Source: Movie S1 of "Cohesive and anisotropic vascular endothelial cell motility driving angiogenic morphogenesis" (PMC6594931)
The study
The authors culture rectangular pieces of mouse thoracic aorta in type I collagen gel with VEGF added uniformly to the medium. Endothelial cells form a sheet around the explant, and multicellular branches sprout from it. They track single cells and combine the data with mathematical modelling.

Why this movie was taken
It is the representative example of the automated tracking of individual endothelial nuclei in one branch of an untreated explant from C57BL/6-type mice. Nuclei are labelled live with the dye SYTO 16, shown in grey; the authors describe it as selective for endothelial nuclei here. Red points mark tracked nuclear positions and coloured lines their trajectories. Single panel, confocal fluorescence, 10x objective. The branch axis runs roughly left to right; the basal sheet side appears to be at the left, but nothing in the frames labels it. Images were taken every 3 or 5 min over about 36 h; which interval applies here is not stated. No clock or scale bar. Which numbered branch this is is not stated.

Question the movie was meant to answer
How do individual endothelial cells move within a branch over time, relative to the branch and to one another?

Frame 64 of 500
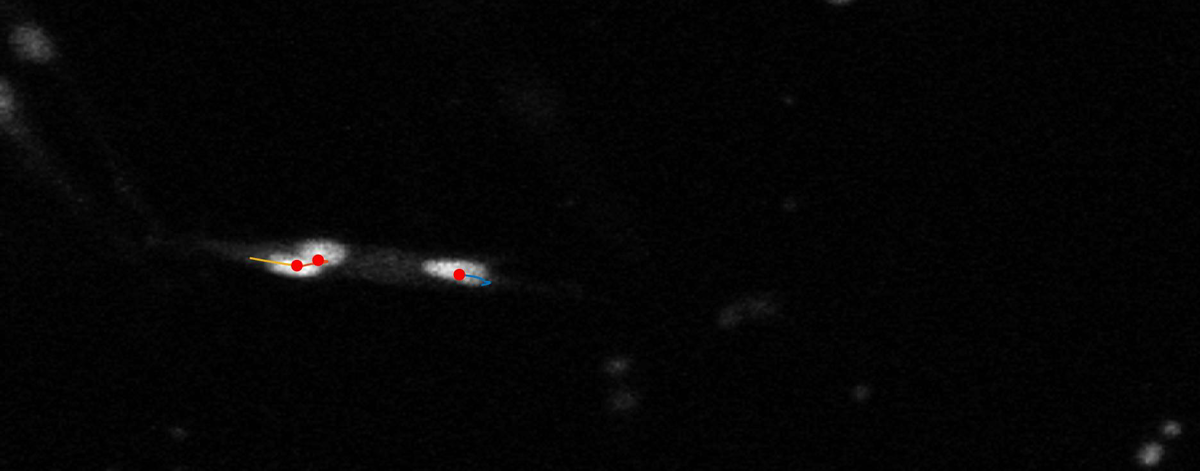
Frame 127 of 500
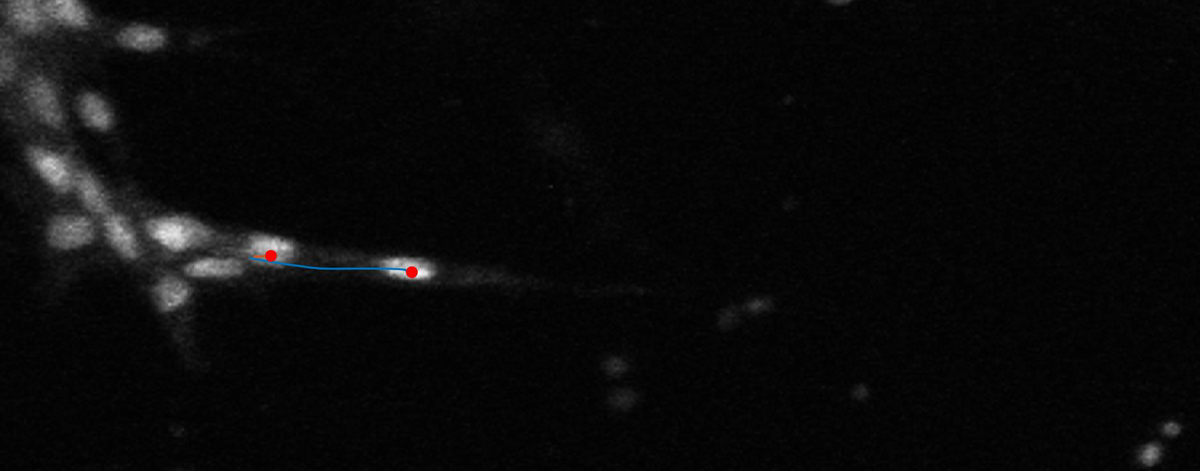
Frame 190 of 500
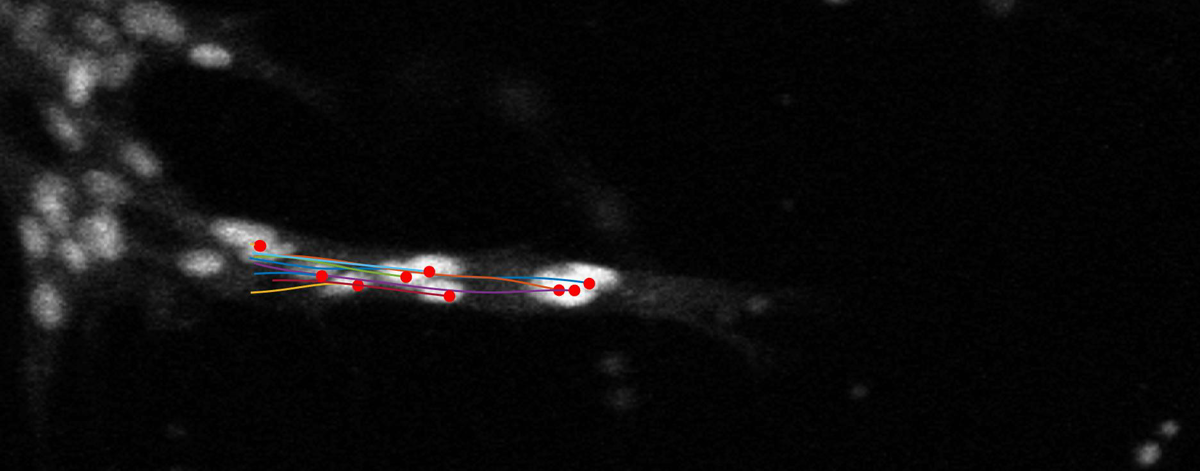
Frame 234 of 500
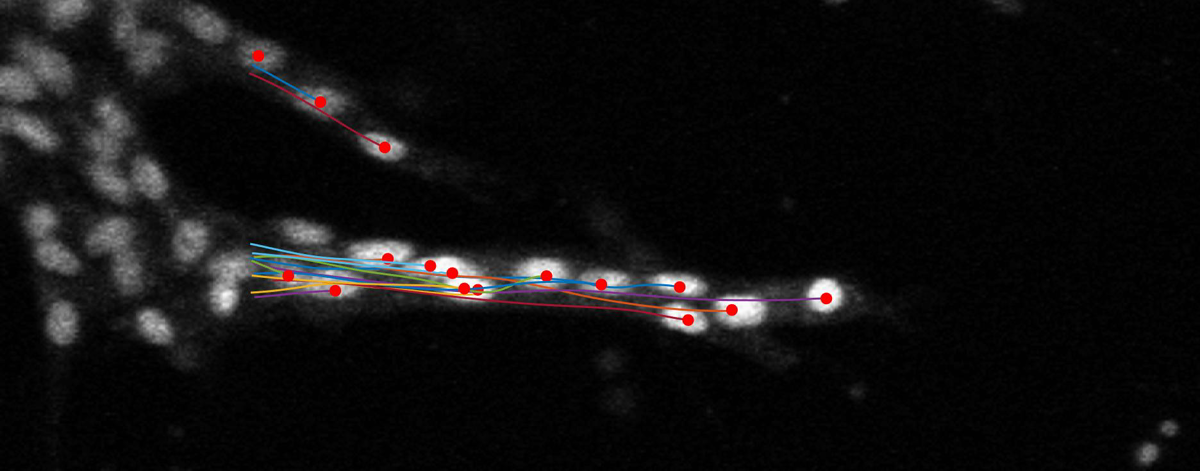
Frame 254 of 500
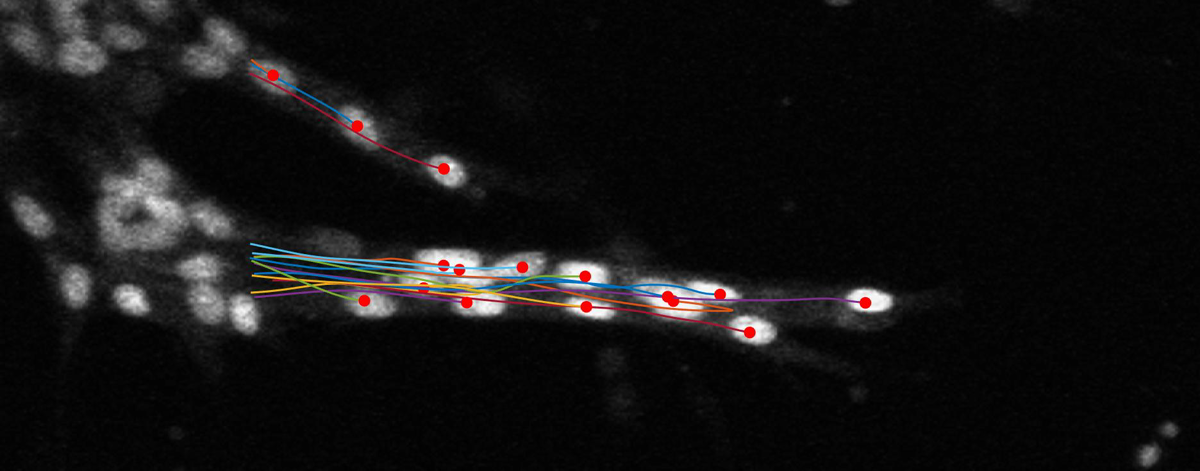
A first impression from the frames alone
The sprout's leading process grows onto the remnants of an isolated cell, which then disappear. Seen: an elongated dim body in the gel shrinks into two small pieces. The sprout's process later extends to the nearer piece, covers both, and the pieces are no longer distinguishable when the lead nucleus arrives. Inference: the earlier cell may have left a matrix track, its remains may guide or adhere to the tip, or endothelial cells may engulf them. Endothelial uptake of apoptotic bodies is known elsewhere; here it is a guess. Chance alignment, or masking by the bright nucleus, is possible.

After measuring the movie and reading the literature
Vessel sprout overruns two specks of cell debris
In one recording a growing mouse vessel sprout reaches and covers two small glowing pieces left by an earlier lone cell, but the movie cannot show that the pieces guided it or were eaten, because they may simply be hidden under the brighter sprout.

The tests that would decide this - depth of the pieces, a death or uptake label, collagen imaging, and a comparison with chance - could not be run. What follows concerns one sprout system in one recording.

An isolated dim cell lies in the collagen ahead of a young endothelial sprout. Between frames 43 and about 50 its right half drops out abruptly, its faint tail having already broken into beads, and two compact pieces remain. The farther piece brightens. This looks like death, but a live cell leaving the focal plane could look similar. The pieces then hold their place to within a few pixels, apart from drift shared by other debris.

The sprout's process initially heads slightly above them. At frames 150-157 its lower rim bends to meet the nearer piece; by 180-186 the upper part covers the farther one and runs on. Of nine tracked specks, three are met in the image plane, two are covered, and removal is demonstrated for none.

The claimed disappearance is unresolved. In Movie S2, the same recording almost free of overlay, the farther piece is visible to about S1 frame 207 and then lies beneath brighter sprout signal. If light adds, it should have remained detectable, and it does not: contrast 5-12 against an expected 33-45. If the brighter layer wins, it would be undetectable whether present or not. The paper does not say whether the images are projections. By eye the nearer piece outlasts the first nucleus, but contrast and DoG measures do not confirm that. A residual at the farther piece's place is weak and may be sprout haze. I favour masking because the piece's total signal barely rose as the haze arrived, and because an uncontacted speck dims as well; loss by uptake stays open.

A second process arcs to a third speck at about frames 234-256 and grows on beside it. That speck remains, so contact alone did not remove it, although it was never covered. Two bends among nine specks hint at probing, without a chance baseline. Four other movies were viewed only coarsely and give no repeat.

The movie matches branch #2 of Fig 3, where the specks appear unmarked at 5 h. The text only says dead cells were excluded from counts. Endothelial uptake of apoptotic cells is already known in general. Verdict: contact and covering in the image are seen; death, removal, guidance and engulfment are untested. This is probably an incidental event of modest interest.

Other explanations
1. Endothelial engulfment or degradation, about 15%. For: the additive test implies loss of F, and N loses measurable contrast as the sprout covers it (16 at frame 150, 7 at 199). Known ability of endothelial cells in general. Against: 0 of 2 pieces is seen carried by a cell; L1 dims without visible contact; a small granule trailing the lower tip nucleus (about 322-357) could not be traced to N or F. Uptake itself is untested.
2. Adhesion or attraction to debris, about 15% (can coexist with masking). For: the process bends to N at 150-157 and arcs to R at 234-250. Against: both grow on; L1 and L2 drew no visible process, though their blur suggests another depth; the other four specks were not examined for this, and most lie far from the sprout. The bends were picked by eye and no chance baseline exists.
3. Matrix track from the earlier cell, about 10%. For: it had a tail pointing ahead; Fig 2c phase panels show cells and fibre-like lines ahead of a branch, not shown to be this one. Against: the tail ran down-right while the main tip continued straight and then up. Collagen was not imaged.
4. The first body was a live cell leaving the plane and leaving or exposing specks, about 30% for that step only. For: its right half vanishes in a few frames. Against: condensing F and the beaded tail suit death better. Not excluded.
5. Splice, drift or overlay artefact: rejected; no duplicate frames, reference specks and S2 agree.

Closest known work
Nearest opened: PMC5712531 (passages), a review stating that non-professional phagocytes including endothelial cells engulf apoptotic cells. Same: the kind of process guessed at. Different: not about sprouts. Left as new: only that, in one recording, a sprout's process meets and covers debris in collagen; uptake is not shown.
PMC6770602 (opened, term search only): pericyte-endothelial dynamics in mouse aortic explants; the search for debris/apoptosis/guidance terms gave no relevant passage.
Not opened, abstract openings only: PMC3018482, microglia and sprouts in aortic rings, living cells; PMC6028026, macrophages in wound vessel sprouting, living cells; PMC10621972, simulated guidance by collagen density and anisotropy, relevant only if a track existed. PMC6594931 is the source.

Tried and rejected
Additive insertion test: implies F was lost, but holds only if light adds; the maximum-type test shows hiding would be undetectable, so together they are indecisive. N's persistence after the lead nucleus: seen by eye, not confirmed by contrast or DoG, so no longer used as firm evidence. Tracks of N and F after about frame 200, and of R after about 296, jumped to nuclei and were discarded; N contrast after about 205 is disturbed by neighbouring nuclei and overlays. Tracing the granule to N or F failed. Not run: a steering-versus-chance count, high-zoom search of other movies. The last literature search was refused and no calls remained for this revision, so the literature check is thin.

